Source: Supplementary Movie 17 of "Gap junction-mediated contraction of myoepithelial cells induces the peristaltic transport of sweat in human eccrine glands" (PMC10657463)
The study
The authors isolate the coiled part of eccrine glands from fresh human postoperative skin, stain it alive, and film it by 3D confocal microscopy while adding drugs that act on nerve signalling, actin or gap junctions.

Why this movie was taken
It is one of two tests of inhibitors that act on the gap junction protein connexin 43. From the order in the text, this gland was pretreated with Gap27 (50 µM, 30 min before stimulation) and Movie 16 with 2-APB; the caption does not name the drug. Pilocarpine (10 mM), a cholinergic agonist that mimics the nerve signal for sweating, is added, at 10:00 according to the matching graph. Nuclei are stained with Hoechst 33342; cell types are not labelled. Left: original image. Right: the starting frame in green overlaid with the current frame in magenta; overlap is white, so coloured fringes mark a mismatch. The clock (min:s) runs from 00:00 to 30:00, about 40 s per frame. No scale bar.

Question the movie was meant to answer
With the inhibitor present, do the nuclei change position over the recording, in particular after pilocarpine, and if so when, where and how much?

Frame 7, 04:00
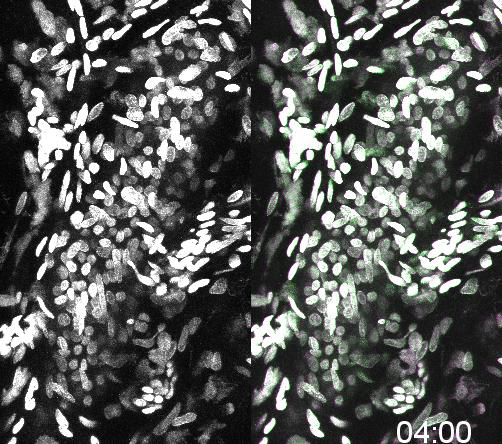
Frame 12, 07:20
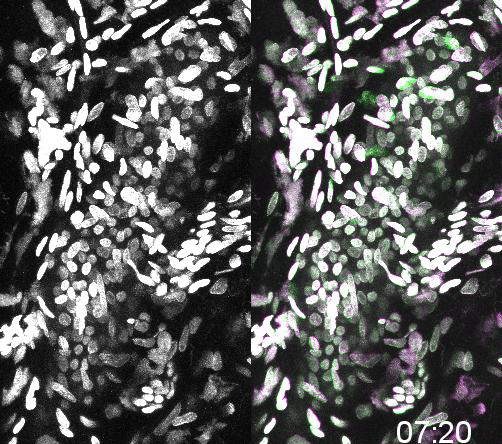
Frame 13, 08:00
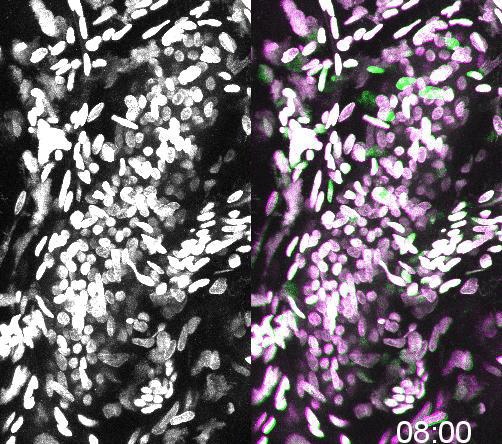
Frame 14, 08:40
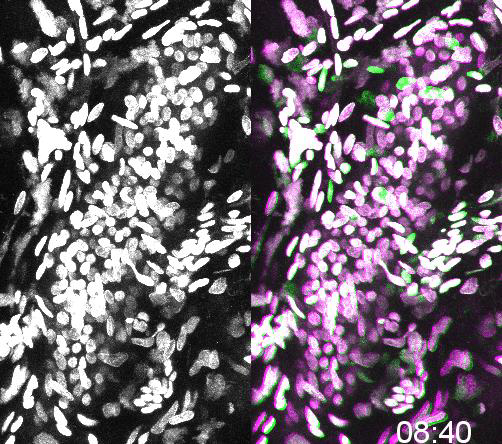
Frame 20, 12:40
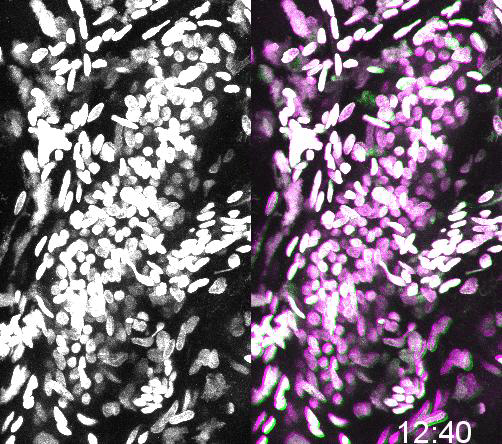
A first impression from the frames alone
Small lasting shortening starts before the stated pilocarpine time, and tilt alone explains it poorly. The fringes go from nearly matched at 06:40 to opposed shifts at 07:20 to 10:00. The notes measured about 0.5 to 0.65% along one axis, held to 30:00. Inference: if a flat coil produced this by foreshortening alone, it would have to tilt about 6 degrees, moving its ends apart in depth by several nuclear widths. That would exchange most of the sampled nuclei, yet most keep their identity. A tissue already sloping would need much less tilt, so tilt is weakened, not excluded. The step may be a weak residual contraction to an earlier drug arrival, or tissue pulled during addition. If it was the response, the reading changes from abolished to strongly reduced.

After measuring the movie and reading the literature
Blocked sweat gland still shortens slightly, early
In one sweat gland treated with the gap-junction blocker Gap27, the imaged tissue shortens by about 0.7% and its nuclei brighten together about 2 to 3 minutes before the stated drug time, which suggests the drug arrived early but does not show whether the gland contracted or the tissue was passively disturbed.

The decisive tests could not be run: no vehicle control on a Gap27 gland, no addition log, no raw stacks. What follows establishes the event, not its cause.

The shortening is real. In this one Gap27 gland, vertical strain stays within 0.03% of zero to 06:40, reaches -0.74% at 10:00 and is -0.72% at 30:00. A synthetic strain is recovered and a simulated gain change gives none. No other three minutes of the movie lose as much area.

The first reader missed that the image brightens at the same time, by 42%, in 97% of 58 unsaturated spots and in the background. The paper's Figure 3d shows a similar field-wide magenta flood with pilocarpine, while the PBS panel stays white, and the 2-APB gland brightens after its addition. Early arrival of the drug at about 07:20 is therefore the likeliest reading, about 70%. Carbenoxolone and atropine glands do not brighten much, so this marker is imperfect. The 10:00 label also disagrees with the clock of Movie 6, if that is the gland in Figure 5a.

Did the gland contract? Both other blocker glands lose area after their stated addition: 2-APB in total 1.5%, mostly slowly, and carbenoxolone about 1% within three minutes. The atropine gland does not, its worst three minutes being -0.23%. Three of three against none of one hints at a small muscarinic response surviving the blockers. I had first reported no step under carbenoxolone; finer sampling corrected that. But its area loss does not clearly last, and the result depends on the registration grid.

Several measurements speak against contraction. The left strip, mostly stroma by eye, shortens 0.59% against 0.72% elsewhere. Round nuclei shorten more than elongated ones here, but equally under 2-APB and less under carbenoxolone. Contraction does not explain a brighter background. A larger sideways drift starts in the same frame.

Tilt from flat fails because neighbouring nuclei keep relative position to 0.17 pixel late, 0.31 early. A sloping block turning 1-2 degrees is not excluded.

My ranking is weak residual contraction 40%, passive disturbance 35%, tilt or focus 20%. Uninhibited glands shorten 4-10%, so any residual is small, and the paper already says Gap27 only attenuates. What is added is the early, lasting step with brightening in one movie, and a caution that the printed time may not mark the drug.

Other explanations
Passive disturbance on fluid addition (mechanical, osmotic or gel settling), 35%. For: stroma included, whole-field brightening, one-frame jump of -0.28% at 11:00 in Movie 16 with a brightness dip, so strain and brightness are not locked at every moment. Against: atropine gland shows no step; PBS panel in Fig. 3b stays white; both n=1.
Tilt or refocus, 20%. For: brightening, drift, nuclei lost and regained in the upper coil. Against a tilt from flat (about 6.8 deg): neighbour scatter of only 0.17 px late (null 0.04-0.07), although 0.31 px at frames 15-18, would need neighbours within about 1.4 px in depth (about 2.6 px using the early value), implausible for a 24-60 um stack. Frame match recovers (median 0.915 to 0.969) while strain stays. Brightness rises everywhere. A pre-sloped block turning 1-2 deg is not excluded.
Thermal or stage drift alone, under 5%: three other drift cycles carry <=0.07% strain.
Saturation, gain or isotropic magnification: rejected for the strain.

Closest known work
Nearest: PMC10657463 (opened; the source). Same: pilocarpine contraction of human eccrine coils, partly blocked by Gap27. Left as new: a sub-percent, lasting, field-wide step with brightening, before the stated time in one movie, and small area loss in the two other blocker movies.
PMC5479532 (opened): fixed human sweat glands, proposes synchronous myoepithelial contraction; no live strain.
PMC6121443 (opened): hyperosmolarity compacts chromatin and changes Hoechst 34580 lifetime; different dye, cells and much larger dose; bears only on an osmotic cause.
PMC12061121 and PMC8741770 (not opened, search results): acetylcholine calcium signals in ex vivo sweat glands; a sweat-gland myoepithelial cell line.

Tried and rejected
My first version said the CBX movie had no comparable step. That was wrong: coarse sampling hid it. Finer sampling shows area strain going from +0.18 to -0.83% between frames 21 and 27. CBX also has large opposite-signed creep beforehand, and its net area change returns to +0.23% at frame 56 in the later fit (-0.56% at frame 57 in a check with another window grid), so its loss may not last and depends on method.
Also rejected: saturation or gain faking strain; drift alone; isotropic magnification; tilt from flat; pure opposed-end tilt as the cause of brightening. Tissue selectivity was not consistent (round nuclei shorten more in 1 of 3 movies). Movies 6, 7, 14 and 15 repeat frames, so their onsets are coarse. Fits in Movie 14 lose windows after frame 30.

